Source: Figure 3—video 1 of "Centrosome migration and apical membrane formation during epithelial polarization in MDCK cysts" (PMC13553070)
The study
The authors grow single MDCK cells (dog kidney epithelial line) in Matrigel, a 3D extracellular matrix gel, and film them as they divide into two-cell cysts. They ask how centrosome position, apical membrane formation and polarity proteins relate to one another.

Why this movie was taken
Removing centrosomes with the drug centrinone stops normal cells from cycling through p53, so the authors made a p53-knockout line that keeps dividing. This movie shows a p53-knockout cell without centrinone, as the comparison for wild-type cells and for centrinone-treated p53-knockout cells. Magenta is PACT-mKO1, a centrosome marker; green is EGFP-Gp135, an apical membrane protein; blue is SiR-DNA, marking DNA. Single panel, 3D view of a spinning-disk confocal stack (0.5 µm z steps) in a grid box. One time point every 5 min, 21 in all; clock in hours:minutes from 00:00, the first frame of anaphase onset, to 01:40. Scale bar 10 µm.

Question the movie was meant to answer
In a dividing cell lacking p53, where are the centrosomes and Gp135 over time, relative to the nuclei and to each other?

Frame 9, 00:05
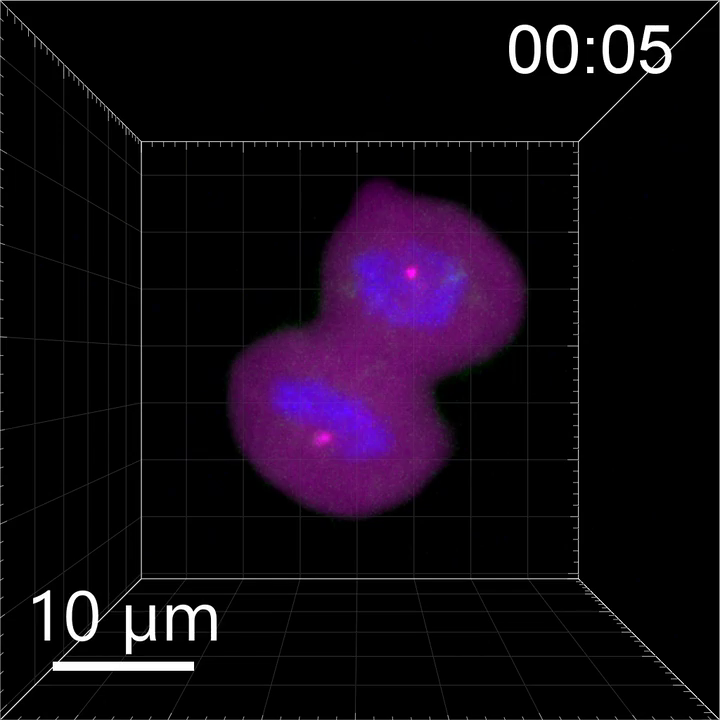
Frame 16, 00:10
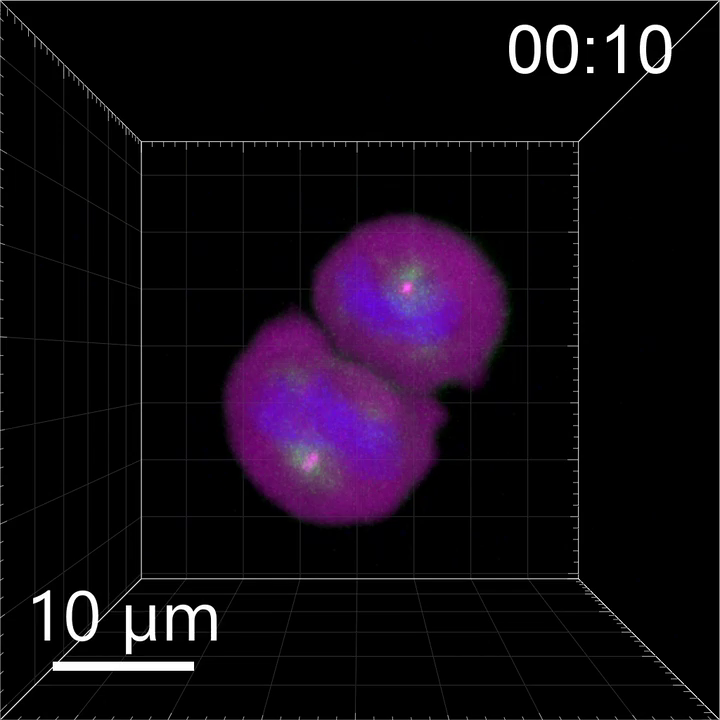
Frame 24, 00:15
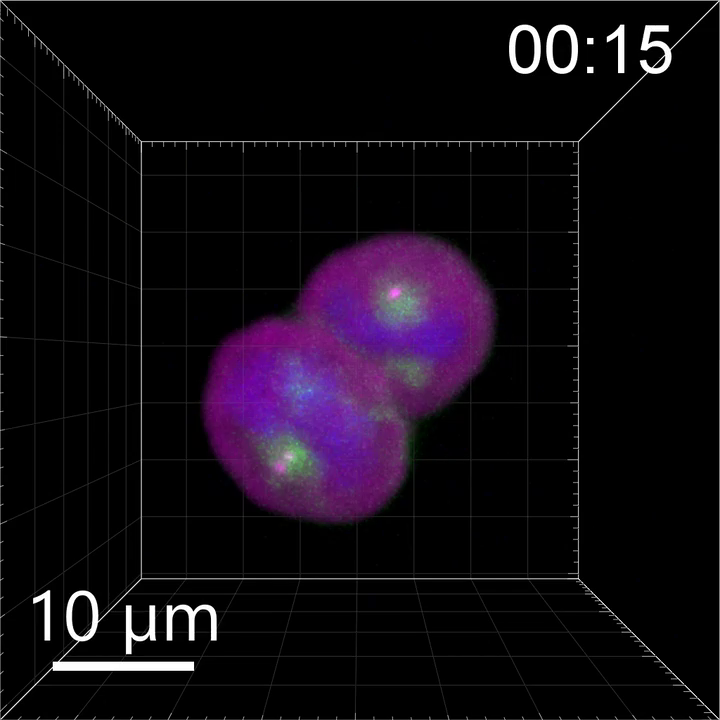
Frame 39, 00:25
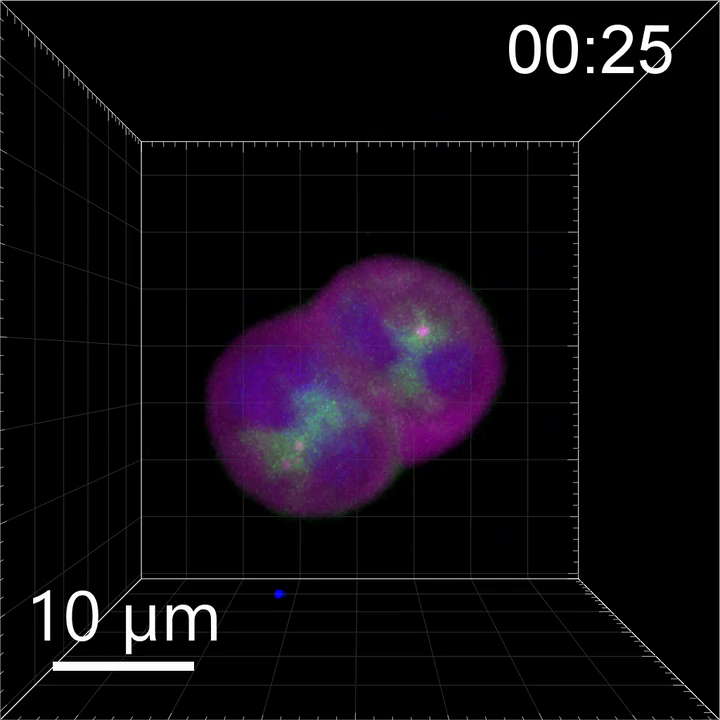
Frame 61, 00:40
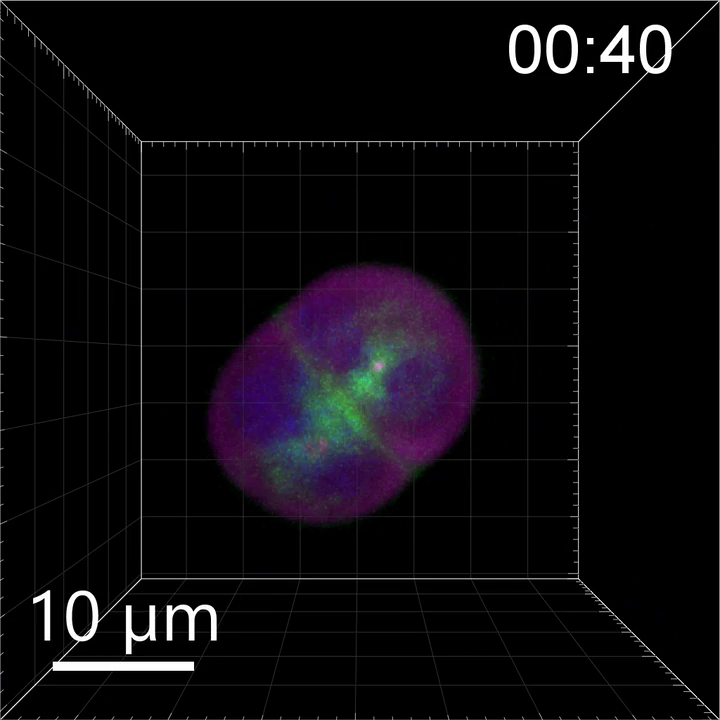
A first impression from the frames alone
Centrosome and Gp135 store appear to move through a gap in a lobed or ring-shaped nucleus instead of going round it. Seen: at 00:05 the upper chromatin looks like an open ring around the centrosome. At 00:10–00:20 each centrosome lies on the side of its chromatin away from the contact. By 00:25–00:40 each lies in a cleft between two chromatin lobes, and a continuous Gp135 band runs through the cleft toward the contact. Both daughters do this, and no centrosome is seen rounding a nuclear edge. Inference: a telophase chromatin ring, or a nucleus that re-forms around a bundle of microtubules and membrane, leaves a central channel that shortens the route from spindle pole to apical site. Alternatively, centrosome forces could indent the nucleus. The background does not mention nuclear shape as part of the path. Overlap in depth could mimic a channel.

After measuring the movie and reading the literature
Centrosomes nest in re-forming nuclei; crossing unproven
In three of six daughter kidney cells the centrosome sits in a notch of the re-forming nucleus after division, and in two of the six it crosses to the other side along a line with less DNA, but these flattened movies cannot show whether it goes through the nucleus or over it.

The test that would decide this, a side view of the stack, cannot be run on these flattened movies. The next best, DNA level where the centrosome crosses, came out against a resolved gap in this cell. What follows is limited to six daughters of three cells.

After division each centrosome starts at the far pole and ends facing its sister. The first reader proposed a short cut through a gap in the nucleus.

The beginning holds. Upper chromatin is ring-like at 00:00-00:05, although the deepest point at 00:05 coincides with the masked centrosome, and DNA around the centrosome is then not significantly low (rank 0.15). At 00:10-00:30 the upper centrosome, wrapped in Gp135, sits in a DNA-poor place on the outer side, in a notch from 00:20 (0.24-0.42 of nuclear level against 0.88-0.90). It then crosses near the midline at 00:40-00:55, but with DNA at 0.78-0.80, like many random points. The two lobes are joined by DNA; their separateness is partly green over blue. The lower centrosome is off-centre, with 0.66-0.90 at mid-nucleus. Some clock times repeat an image.

Across movies, three of six daughters show clear notch residence and two of six cross along a DNA-poor line. The wild-type right centrosome goes from -2.35 to +1.17 um by 00:30 along a dip reaching 0.47 of the lobes, yet only its last crossing value falls below the random 5th percentile. The suspension left centrosome has one such value, 0.45, near the middle, with slight clipping; the next is 0.75. The wild-type left stays at the nuclear edge, and the suspension right crosses with no gap.

In the centrinone movie both nuclei of one cell have a central hole at 00:20 (0.56, 0.30). If this cell lacks centrosomes, as the treatment intends but I did not verify, the ring does not need one. What makes or keeps the notch is untested, and so is any effect on Gp135 delivery.

The paper describes the migration and Gp135 following the same path, scored by angle and distance; I read no mention of nuclear shape as route. Its figures, including 3A, could not be opened. The nearest paper opened, PMC8933627, has centrosomes moving to the bridge; lobed nuclei in PMC9302971 are spindle-dependent. Title and abstract searches found no account of this route.

So: notch residence is real in three of six; true passage in at least one I put at 0.4, and in this movie's upper daughter at 0.25, with sliding over the nucleus more likely there.

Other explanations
(a) The centrosome slides over or under an indented nucleus, and crossing is projection overlap. For: main upper (0.78-0.80, rank 0.35) and suspension right (0.87-0.92). Against: DNA-poor lines in 2 of 6 daughters. About 0.45 overall and the leading reading for the main-movie cell.
(b) Nucleus or doublet rotation carries the centrosome to the other side. For: wild-type and suspension doublets visibly turn. Against: main upper nucleus turns little. About 0.15; can combine with (a).
(c) Centrosome or microtubule forces make the notch. Untested. The centrinone ring (1 cell) argues only that the early ring does not need a centrosome, if that cell truly lacks one.
(d) A route used by every daughter. Counts speak against it: 2 of 6. Wild-type left stays 2.1-3.2 um lateral (half-width 2.6-3.9 um), DNA 0.11-0.41.

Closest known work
Nearest opened: PMC8933627 (keyword passages): centrosomes move toward the cytokinetic bridge with Rab11 endosomes; the passages give no route relative to nuclear shape. Source PMC13553070 (opened): same migration in MDCK, no nuclear-shape route found. PMC9302971 (opened, keyword passages): KIF22 mutations give lobed, fragmented daughter nuclei in a spindle-dependent way; mutant HeLa cells, no centrosome passage in the passages read. Left as new: only the route, a centrosome lodged in a post-mitotic nuclear notch and crossing near mid-nucleus in 2 of 6 daughters, with passage unproven. Abstract only: PMC4350100 (YB-1 loss, lobulated nuclei), PMC12697561 (microtubules embedded in fly nuclei), PMC8932920 (Dictyostelium, semi-closed mitosis). Ring-shaped telophase chromatin and a centrosome nested in a nuclear dent are ordinary by general knowledge; the searches returned no primary paper for them.

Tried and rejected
Raw blue as DNA: rejected, contains the magenta cell body. DNA directly under the centrosome: rejected because of subtraction, replaced by a 0.5-1.1 um ring with a random-point null and a clipping check (0 in main and wild type, 0.01-0.11 in suspension). Closed-hole test: detects centrinone holes (0.56) and the main early ring, not later stages. Later centrinone dips (0.41 at 01:00) may be nucleoli and were not counted. Nuclear axes at 00:25 in the main movie are uncertain where the nuclei touch. Side view, Methods in full and Figure 3A: not done or not available.

